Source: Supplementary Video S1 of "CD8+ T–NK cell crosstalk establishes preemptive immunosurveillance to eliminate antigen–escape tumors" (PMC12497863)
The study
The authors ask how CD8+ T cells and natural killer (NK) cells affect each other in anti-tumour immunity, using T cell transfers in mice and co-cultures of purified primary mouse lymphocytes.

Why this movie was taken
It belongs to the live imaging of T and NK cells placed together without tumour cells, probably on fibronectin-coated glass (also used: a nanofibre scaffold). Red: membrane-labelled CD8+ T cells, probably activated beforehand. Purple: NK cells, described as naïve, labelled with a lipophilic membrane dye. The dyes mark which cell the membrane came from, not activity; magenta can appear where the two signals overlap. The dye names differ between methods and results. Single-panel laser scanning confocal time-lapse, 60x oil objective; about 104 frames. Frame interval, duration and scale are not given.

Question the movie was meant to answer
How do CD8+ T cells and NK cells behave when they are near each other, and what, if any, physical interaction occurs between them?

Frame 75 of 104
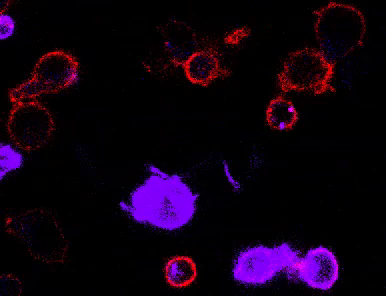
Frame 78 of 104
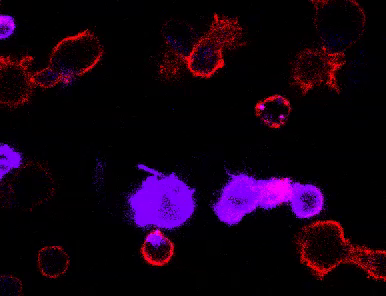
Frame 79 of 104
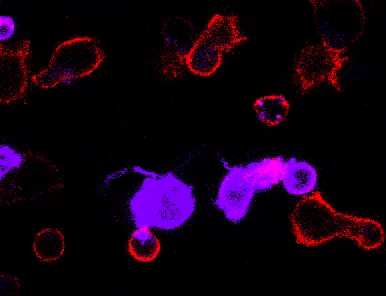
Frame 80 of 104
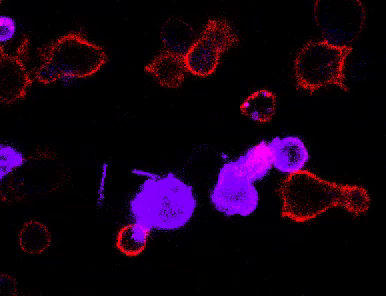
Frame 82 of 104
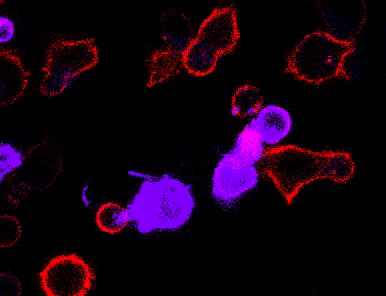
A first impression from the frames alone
The captured NK label barely moves relative to the substrate while the T cell crawls past it. Seen: the free particle slows as it rises beside the edge NK cell. From about frame 71 the NK-label patch stays in nearly the same field position, with small excursions (for example near frame 94). Over the same frames the T cell elongates, moves its front on and changes shape around the patch. The notes read this as capture at the front, slip to the neck, then carriage in the uropod. Inference: the particle may instead be stuck to the glass, with the T cell moving over or wrapping it. The front-to-rear movement would then come from the cell, not the cargo. A third reading is that the late diffuse signal is the T cell's own dim rear signal and not the particle. This weakens the clearest gain of NK material in the movie. Positions were judged from contact sheets only.

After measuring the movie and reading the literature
T cell crawls past a stationary NK-labelled particle
In one event, a drifting particle carrying NK-cell label came to rest and a T cell crawled past it for about 20 frames without carrying it along, but whether the particle was stuck to the glass or to the T cell's outer surface could not be tested.

The key test cannot be run: nothing in this movie shows whether the particle touched the glass, because there is no z data and the T cell never leaves the site. What can be tested is whether the T cell carried it, and in this single event (one particle, one T cell) it did not during frames 70-90.

Here a double-labelled particle drifts past the NK cells and meets a crawling T cell at frame 70. Captured cargo should then travel with the cell. Instead the patch stays within about 2 px SD while the cell body ranges over 26 by 62 px, and its steps follow the cell's with a slope of 0.07. An unconstrained search finds it in the same place in 20 of 21 frames. In two T cells with NK label the label did move with its cell, clearly in one and in x only in the other. The evidence is strong for frames 70-77 and weaker for 78-90, when the cell moved little. So "front, neck, uropod" describes the cell sliding past its cargo.

Why the patch stood still is open. It slowed and dimmed before visible contact, as if settling, and lay on or partly outside the outline; I favour sticking to the substrate at 52%. Against this, a protrusion was only 15 px away at frame 67, and an apparent withdrawal of the front at 71-72, which I first took as support, was not found when the edge was measured. A particle held on the outside of the cell and swept backward would look similar: beads on effector T cells reach the rear in about a minute (PMC8058417), near the time here if frames are 8.5 s apart, inferred from Fig 5D. I give that 33%.

The first reader's range is too long. After frame 90 there is no distinct patch. The rear of the T cell is somewhat brighter than before contact (32-38 against 15-20), but dim spots elsewhere reach similar values, so a gain is neither shown nor excluded.

The paper presents early frames of this movie as NK-to-T transfer and counts magenta pixels per cell type; in the passages, Fig 5 and supplements searched I found no mention of free particles. The Fig S4 image could not be opened, and Video2 offers no comparable event. The value is a caution about one event: overlap of labels need not mean cargo carried.

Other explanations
1. Bound to the outside of the T cell and swept rearward by surface flow, about 33%. UNTESTED. FOR: on a crawling cell such cargo can stand nearly still in the field; beads on effector T cells reach the trailing edge in about 1 min (PMC8058417), and the passage here takes 6-7 frames, roughly 50-60 s if the 8.5 s/frame that I infer from Fig 5D times is right. AGAINST: early slowing only. My earlier point that the front withdrew at 71-72 while the patch stayed failed on measurement: the edge above x = 70 was at y 78, 77, 77 in frames 70-72, so I drop it.
2. Internalised and carried in the uropod, as the notes say, about 9% for frames 70-90. AGAINST: patch at or outside the outline; slope on cell steps 0.07; 2 of 2 controls had label that moved with the cell (control 2 in x only). FOR: weak y correlation 0.33; the patch merges with the rear by 89-90. Later uptake is not excluded.
3. T cell's own rear signal: under 4% for 70-90, since the free particle is followed frame by frame into the patch. For 91-104 it is the simplest reading: dim rear signal existed before contact (mean B 15-20 at frames 69-74) and dim spots elsewhere, not individually matched to uropods, reach about 20-45. AGAINST: the rear rose to 32-38 at 94-104, so a small gain is possible.
4. Drift or tracker locking, about 2%: addressed by reference cells, unconstrained search and controls.

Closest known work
Nearest opened: PMC8058417. Same: external micron-scale cargo passes from front to rear of a crawling effector T cell. Differs: coated beads known to be cell-bound, under a flow assay; here a shed particle of unknown attachment. Left as new: one undocumented example with an NK-labelled particle, nothing mechanistic.
PMC12497863 (source, opened): same movie, claims contact-dependent membrane transfer, does not report this event.
PMC9614430 (passages opened): review of surface flow in amoeboid motility; background.
PMC7499394 (lymphocyte paddling): could not be opened, not used as evidence.
PMC8161413, PMC8850298 (search openings only): trogocytosis reviews, contact-dependent transfer.
Searches for lymphocytes passing or collecting stuck fragments gave nothing closer.

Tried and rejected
Front withdrawal at 71-72 as evidence for glass attachment: visual impression not upheld by edge measurement; withdrawn. Automatic T cell segmentation failed twice; replaced by hand-seeded rim fits that jump several px in elongated frames and disagree with seeds by up to about 9 px. First control track was off target until frame 94; redone and frames 100-104 left out. Tail windows at 67-68 included the edge NK cell and were ignored. Patch area could not separate defocus from uptake. Template matching of the two movies was inconclusive. Novelty label changed from 'artefact': the stationarity is real, only the reading as carriage fails.

